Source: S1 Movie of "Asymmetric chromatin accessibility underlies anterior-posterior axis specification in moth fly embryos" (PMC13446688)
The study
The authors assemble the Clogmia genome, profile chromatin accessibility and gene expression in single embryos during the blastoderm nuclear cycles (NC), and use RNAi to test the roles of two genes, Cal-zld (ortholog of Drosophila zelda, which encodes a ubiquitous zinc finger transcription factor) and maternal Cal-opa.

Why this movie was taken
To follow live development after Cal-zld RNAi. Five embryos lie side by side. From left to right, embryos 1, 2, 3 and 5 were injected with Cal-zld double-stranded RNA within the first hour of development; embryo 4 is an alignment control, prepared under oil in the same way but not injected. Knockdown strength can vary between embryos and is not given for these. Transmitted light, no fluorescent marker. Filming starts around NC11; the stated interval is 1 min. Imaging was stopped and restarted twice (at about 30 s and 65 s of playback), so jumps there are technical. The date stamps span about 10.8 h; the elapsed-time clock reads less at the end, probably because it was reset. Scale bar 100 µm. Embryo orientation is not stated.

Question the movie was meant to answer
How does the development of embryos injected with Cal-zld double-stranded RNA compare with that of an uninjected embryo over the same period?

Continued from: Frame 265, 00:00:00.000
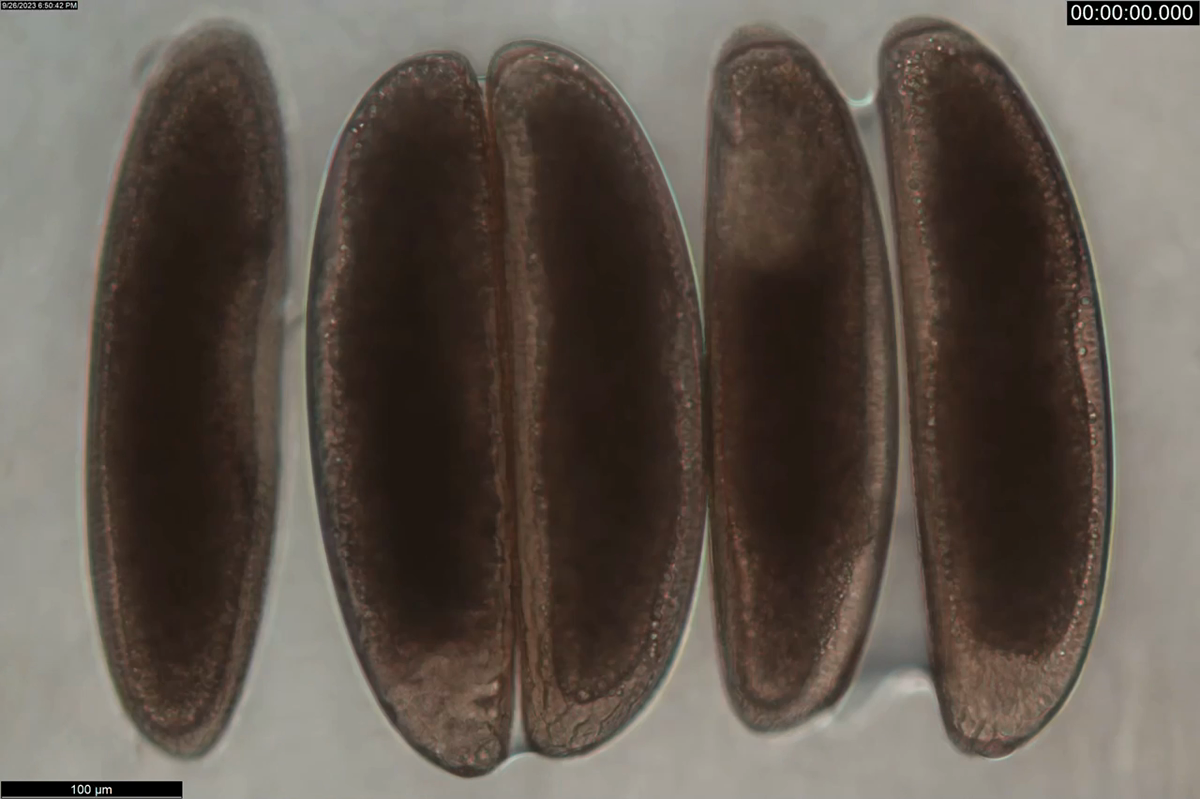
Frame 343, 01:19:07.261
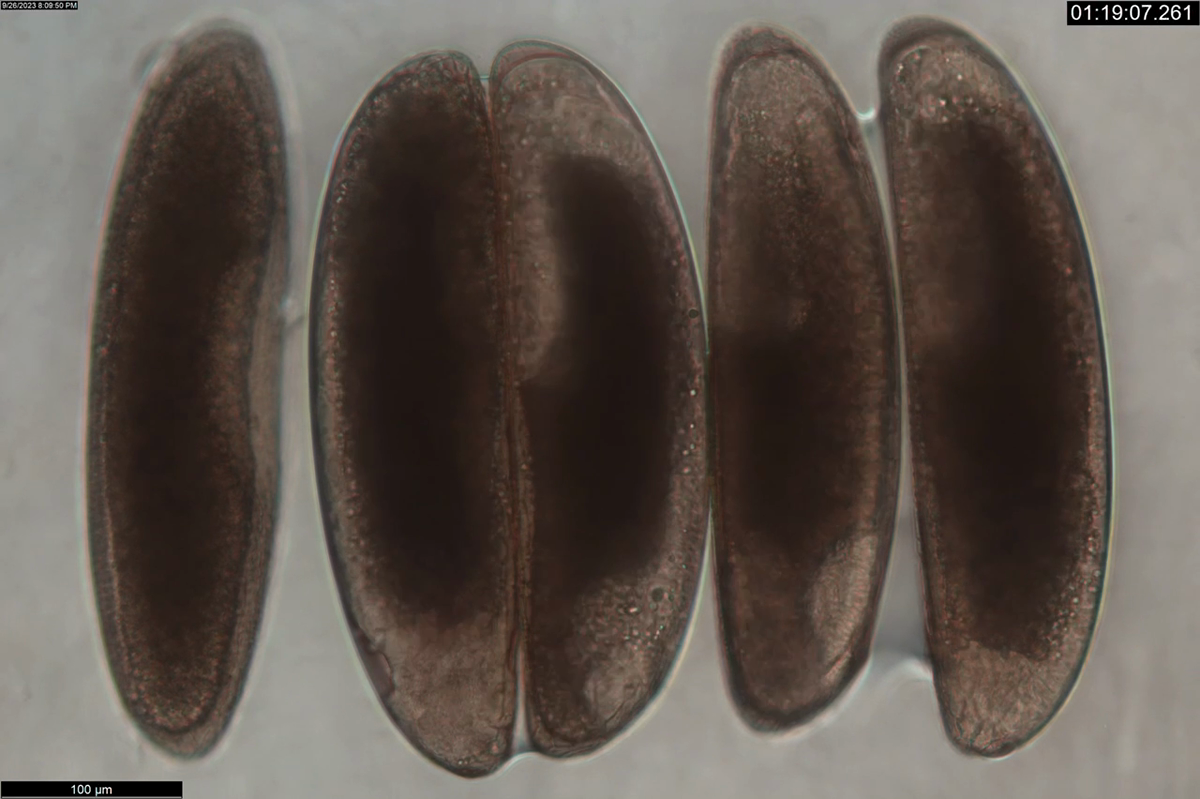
Embryo 4, the uninjected control, continues large-scale morphogenesis. Yolk retreats toward mid-egg mainly in the first 26 minutes, leaving both ends paler; the boundary then creeps only slowly. By 40 minutes a granular streak runs through the tissue of the first cleared end, and the slanting band near the other end rounds into a sharply bounded pocket. This fits rapid germband extension carrying the posterior pocket headward, with ventral head cells folding in at the other end (PMC3883683).

Embryos 3 and 5 now repeat part of this about an hour later. From about 26 minutes a pale pocket appears in each near the same pole and along the same side as in the control, and it advances to about mid-egg. In embryo 3 the surface folds in visibly beside it between about 00:30 and 00:46, the pole then clears, and by 01:19 a pale pocket with large vesicles sits at the opposite end, again as in the control. These embryos have probably begun a delayed and untidy germband extension. Embryo 5's rim bulge flattens, so it was not a lasting fold.

Embryo 2's cap enlarges modestly and smooths, and a notch opens on its outer side near 01:15. Embryo 1's side strip widens slightly. Neither makes a comparable pocket, so the dsRNA embryos diverge, perhaps through uneven knockdown or injection damage.

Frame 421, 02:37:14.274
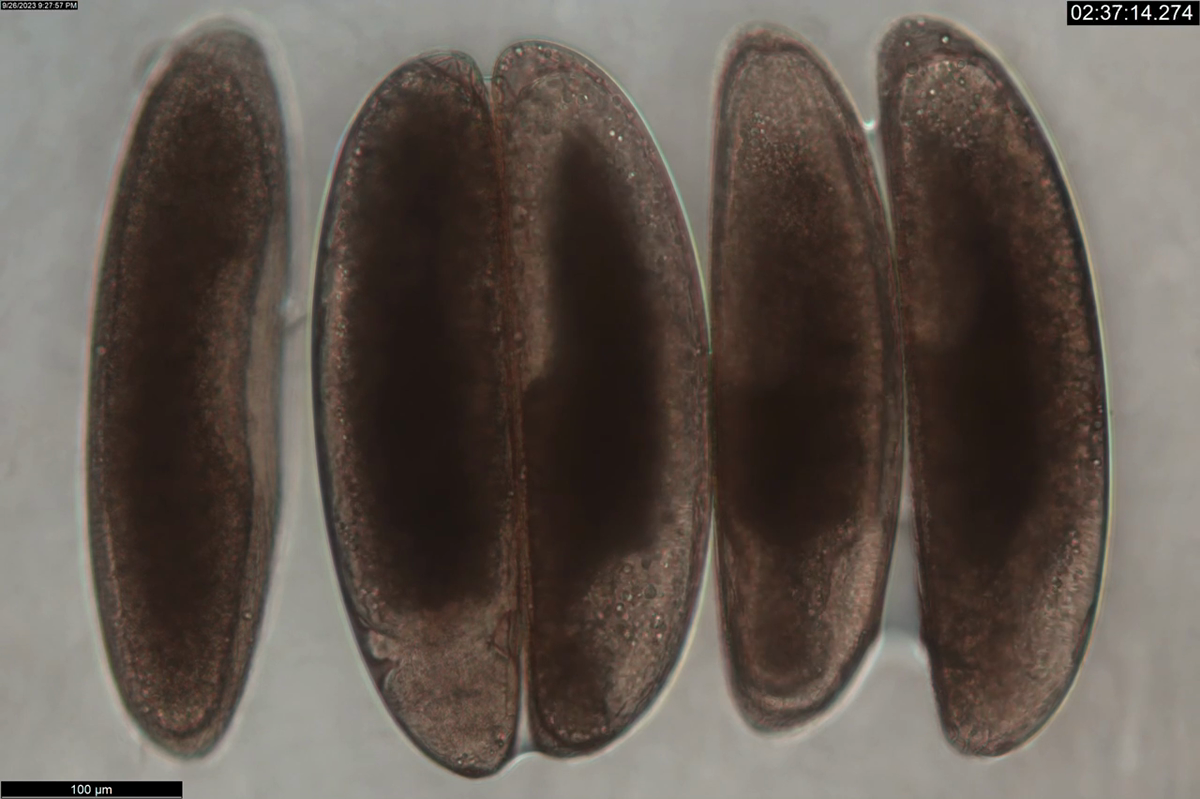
Embryo 4, the uninjected control, turns its early folds into layered tissue. The pocket near one end broadens until about 01:57; from about 02:11 a continuous curved layer lines that pole, with a second tissue edge inside it and a crease across the yolk boundary. At the other end a clearer rim separates from the granular interior. In Clogmia the amnion and serosa enclose the embryo soon after rapid germband extension (PMC3883683), so the new layering may include them, though they can't be identified here.

Embryo 3 follows in a reduced form: its yolk narrows as the outer cortex widens, mainly after 01:45, vesicles persist in the pale pocket, and from about 01:37 a dark curved edge lines the same pole as the control's layer. Embryo 5's yolk-free cap fills from the side facing embryo 4, and the tissue left clear along its outer side becomes striated, perhaps with elongated cells.

Embryo 2 becomes pinched: the outer notch deepens and, late in the interval, a second one opens opposite it on the side facing embryo 3, like a constriction between cap and yolk. Embryo 1 barely changes. Continued movement argues against simple arrest; embryos 3 and 5 look late and poorly built, consistent with Cal-zld loss though injection injury isn't excluded.

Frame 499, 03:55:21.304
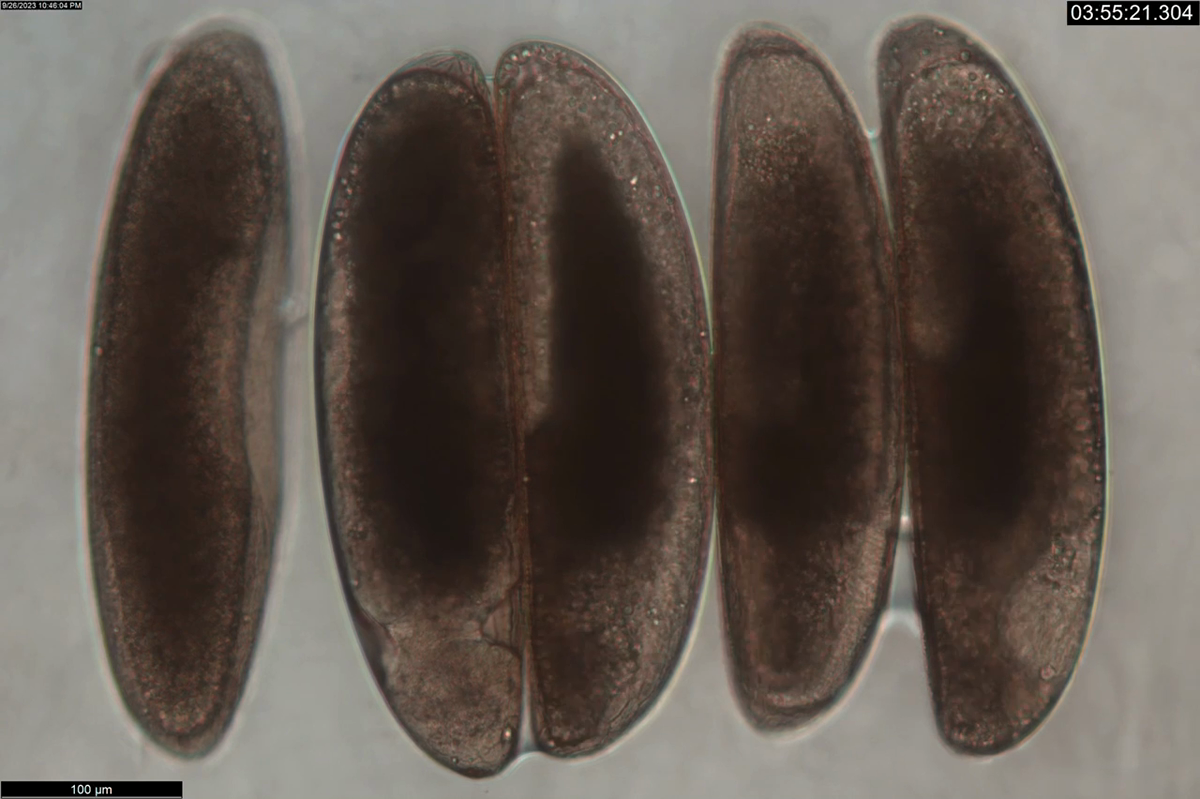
Embryo 4, the uninjected control, settles into a slower phase that keeps the tissue layers it built. Over 78 minutes the curved lining at one pole and the tissue edge inside it persist with only slight reshaping, while coarse granules gather at the yolk border near the other, clear end. This fits the slow phase of germband extension, although neither segments nor membranes are resolved.

The dsRNA embryos keep rearranging their contents. In embryo 2 the two opposed notches widen into clear, fluid-like spaces under the egg envelope and pinch the cap from the yolk; from about 03:22 a fine line runs from the notch facing embryo 3 part of the way across. Embryo 3's large vesicles fade as granular material fills that clearing. In embryo 5 the striated outer tissue rounds up into a sharply bounded pale pocket, first near 03:00 and distinct by 03:40. It lies at the end and side where the control's pocket formed about three hours earlier, so it could be a late version of that infolding, though separated cytoplasm is possible. Embryo 1 remains nearly static. None approaches the control's organization. Delay therefore explains part of the difference in embryos 3 and 5 but not the pinching of embryo 2, and injection injury remains possible.

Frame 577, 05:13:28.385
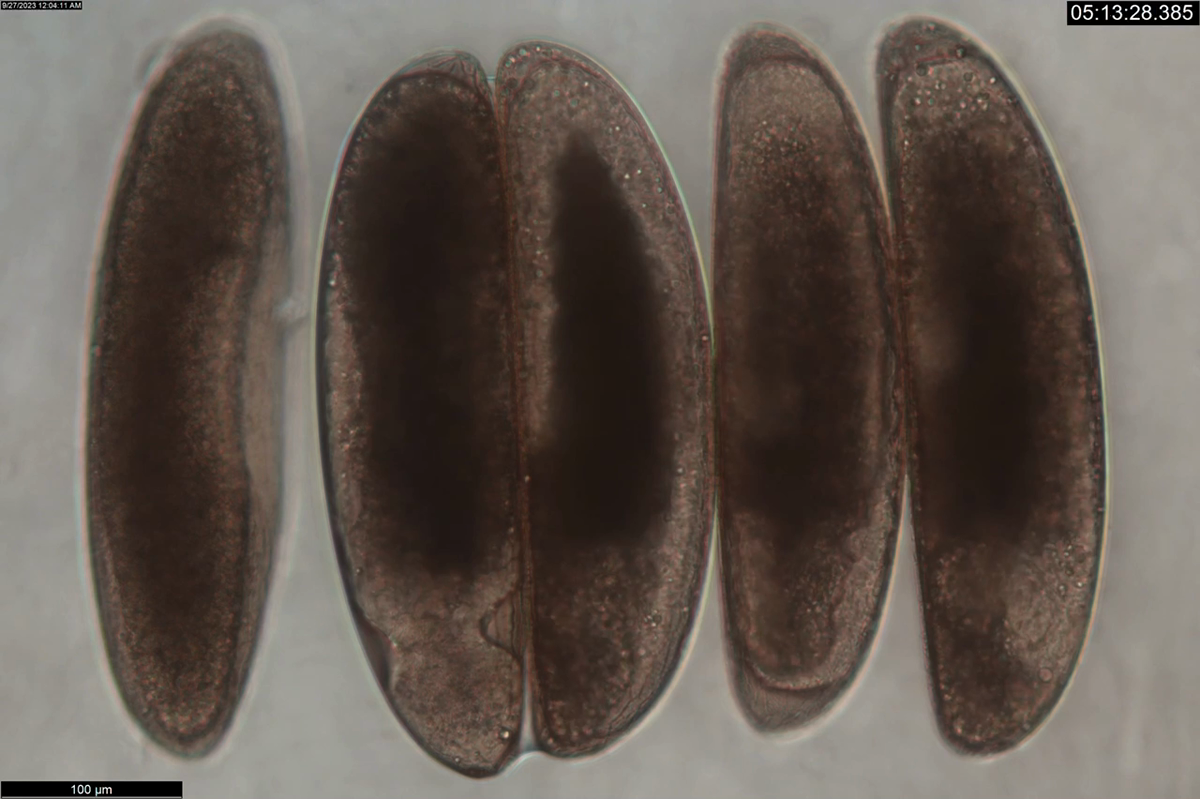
Embryo 4, the uninjected control, resumes visible morphogenesis. From about 04:33 the curved tissue edge at the pole with the layered lining draws progressively away from the egg surface, leaving a sharply bounded, finely lined cap by 05:13. The side facing embryo 5 becomes lumpy and wavy, mostly after 04:47. In Clogmia parasegmental furrows appear while the germband is still slowly extending, and retraction starts only several hours later (PMC3883683). So the bulges may be early segmental furrows and the cap a space opening beneath the extraembryonic covering, rather than a shortening germband. Tissue wrinkling is an alternative, since neither segments nor membranes are resolved.

The dsRNA embryos show smaller changes. Embryo 5's pale pocket stays in place with a rounded border through most of the interval and softens only slightly at the end, which favours a lasting tissue compartment over drifting yolk and cytoplasm. Embryo 3's yolk step beside embryo 2 smooths out. In embryo 2 the fine line across the cap fades, while the two opposed indentations remain and become smoother. Embryo 1 stays nearly static. Sustained, organized progression is confined to the control, consistent with Cal-zld loss, although injection injury cannot be excluded.

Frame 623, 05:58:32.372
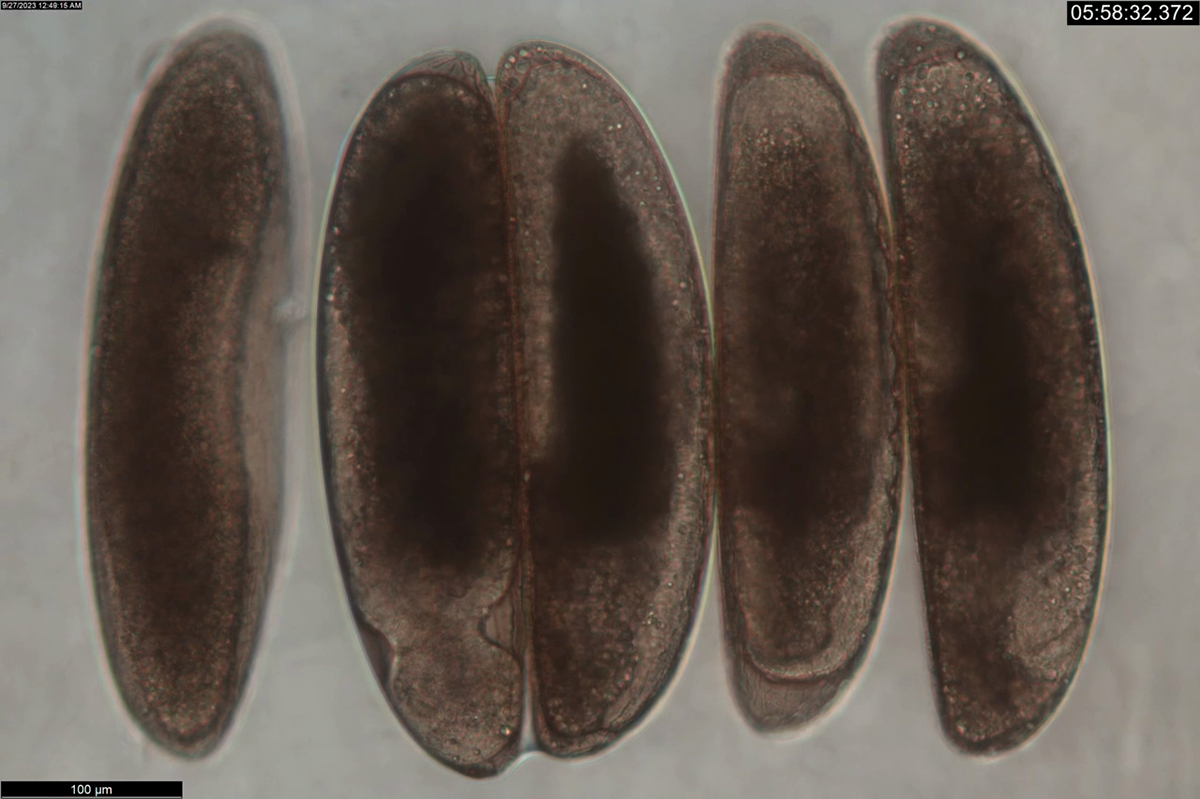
Embryo 4, the uninjected control, consolidates the tissue beneath its lined polar cap. The cap persists with little enlargement, while the pale layer under its edge becomes a clearer J-shaped band that rounds the pole and continues up the side facing embryo 5, with a more distinct inner border by 05:45. At the opposite end the contents also draw back slightly from the pole. A germband thickening and furrowing within its coverings would fit this stage in Clogmia, where retraction comes later (PMC3883683), but segments and extraembryonic membranes remain unresolved.

Embryo 3 now makes a smaller version: by about 05:37 a dark curved tissue edge at the same pole stands off the surface beneath a thin pale cap, about an hour after the control's edge withdrew. Embryo 5's pale pocket keeps its rounded edge, and from about 05:40 an oblique line crosses it and persists, perhaps a fold or a boundary between tissue layers. Embryo 2 keeps its two opposed indentations without a clear line across the cap, and embryo 1 stays nearly static. The dsRNA embryos can thus form local boundaries, and embryo 3 a rudimentary polar layer, but none builds the control's extensive layering.

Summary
A fly egg begins as a syncytium: its nuclei divide in shared cytoplasm around the yolk, then settle under the surface, become enclosed in cells and fold as a sheet. Times here are elapsed hours from the date stamps.

For about 2 h all five embryos passed pulses of cortical change that fit nuclear divisions. In uninjected embryo 4 the last came at about 1.6 h and left units 4.6 µm apart. By 3.5 h it had a tall, even, striated layer, consistent with cellularization. From about 3.9 h a polar plate thickened and sank in, and yolk moved away from both poles. By 7.5 h it had layered tissue, and from about 9.4 h an inner edge withdrew beneath a lined polar cap. This order fits posterior plate invagination, germband extension and membrane formation in Clogmia (PMC3883683).

The Cal-zld dsRNA embryos formed coarser or uneven cortical layers. Embryo 5, and probably embryo 2, divided again near 3 h. Embryos 3 and 5 made pale pockets like the control's about an hour late, then developed incompletely. Embryo 2 pinched off a polar cap and embryo 1 changed little after forming a side strip. None built comparable layers by 10.8 h.

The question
The movie answers this partly. Injected and uninjected embryos look similar at 00:00. By 02:12 on the first clock the units of embryo 5 are coarser, 6.7 against 4.6 µm. At 03:31 only embryo 4 has the tall, even layer, and at 04:24 only it remodels in an organized way. On the second clock, embryos 3 and 5 attempt the same yolk movements between about 00:26 and 01:19, so they are delayed rather than arrested, but at 05:58 their tissues are still poorly layered. Delay alone does not explain this, nor embryos 1 and 2.

This is consistent with Cal-zld being needed for timely, orderly cellularization and gastrulation. The authors' Drosophila movie is similar in outcome: the embryo lacking zelda function has not folded 74 min into NC14, when the control has. The present movie does not prove the cause: there is one control, it was not injected, the embryos were not exactly in step, knockdown was not measured, and the four phenotypes vary.

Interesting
1. Embryo 5's polar yolk boundary moved out and back between about 0.7 and 2.1 h, and yolk re-entered the cap just after each probable division pulse; embryo 2 did the same near 3 h. Cortical contraction waves or flows linked to nuclear cycles could drive this. My confidence is moderate. Imaging labelled nuclei and myosin in uninjected, buffer-injected and Cal-zld dsRNA embryos would test it.

2. Embryo 5's units lay nearly one and a half times as far apart as the control's, then became finer in a wave about an hour after the control's last division. The knockdown or injection may slow the last cycles or cost nuclei. My confidence is moderate that the spacing differs, low on the cause. Counting labelled nuclei through NC11 to NC14 with an injected control would separate these.

3. Embryos 3 and 5 placed their pale pockets at the same poles and sides as the control. Axis polarity may survive knockdown while the tissue is built badly; yolk displacement without true invagination is possible. My confidence is moderate. Membrane and nuclear labels with optical sectioning and axis markers would show whether cells line the pockets.

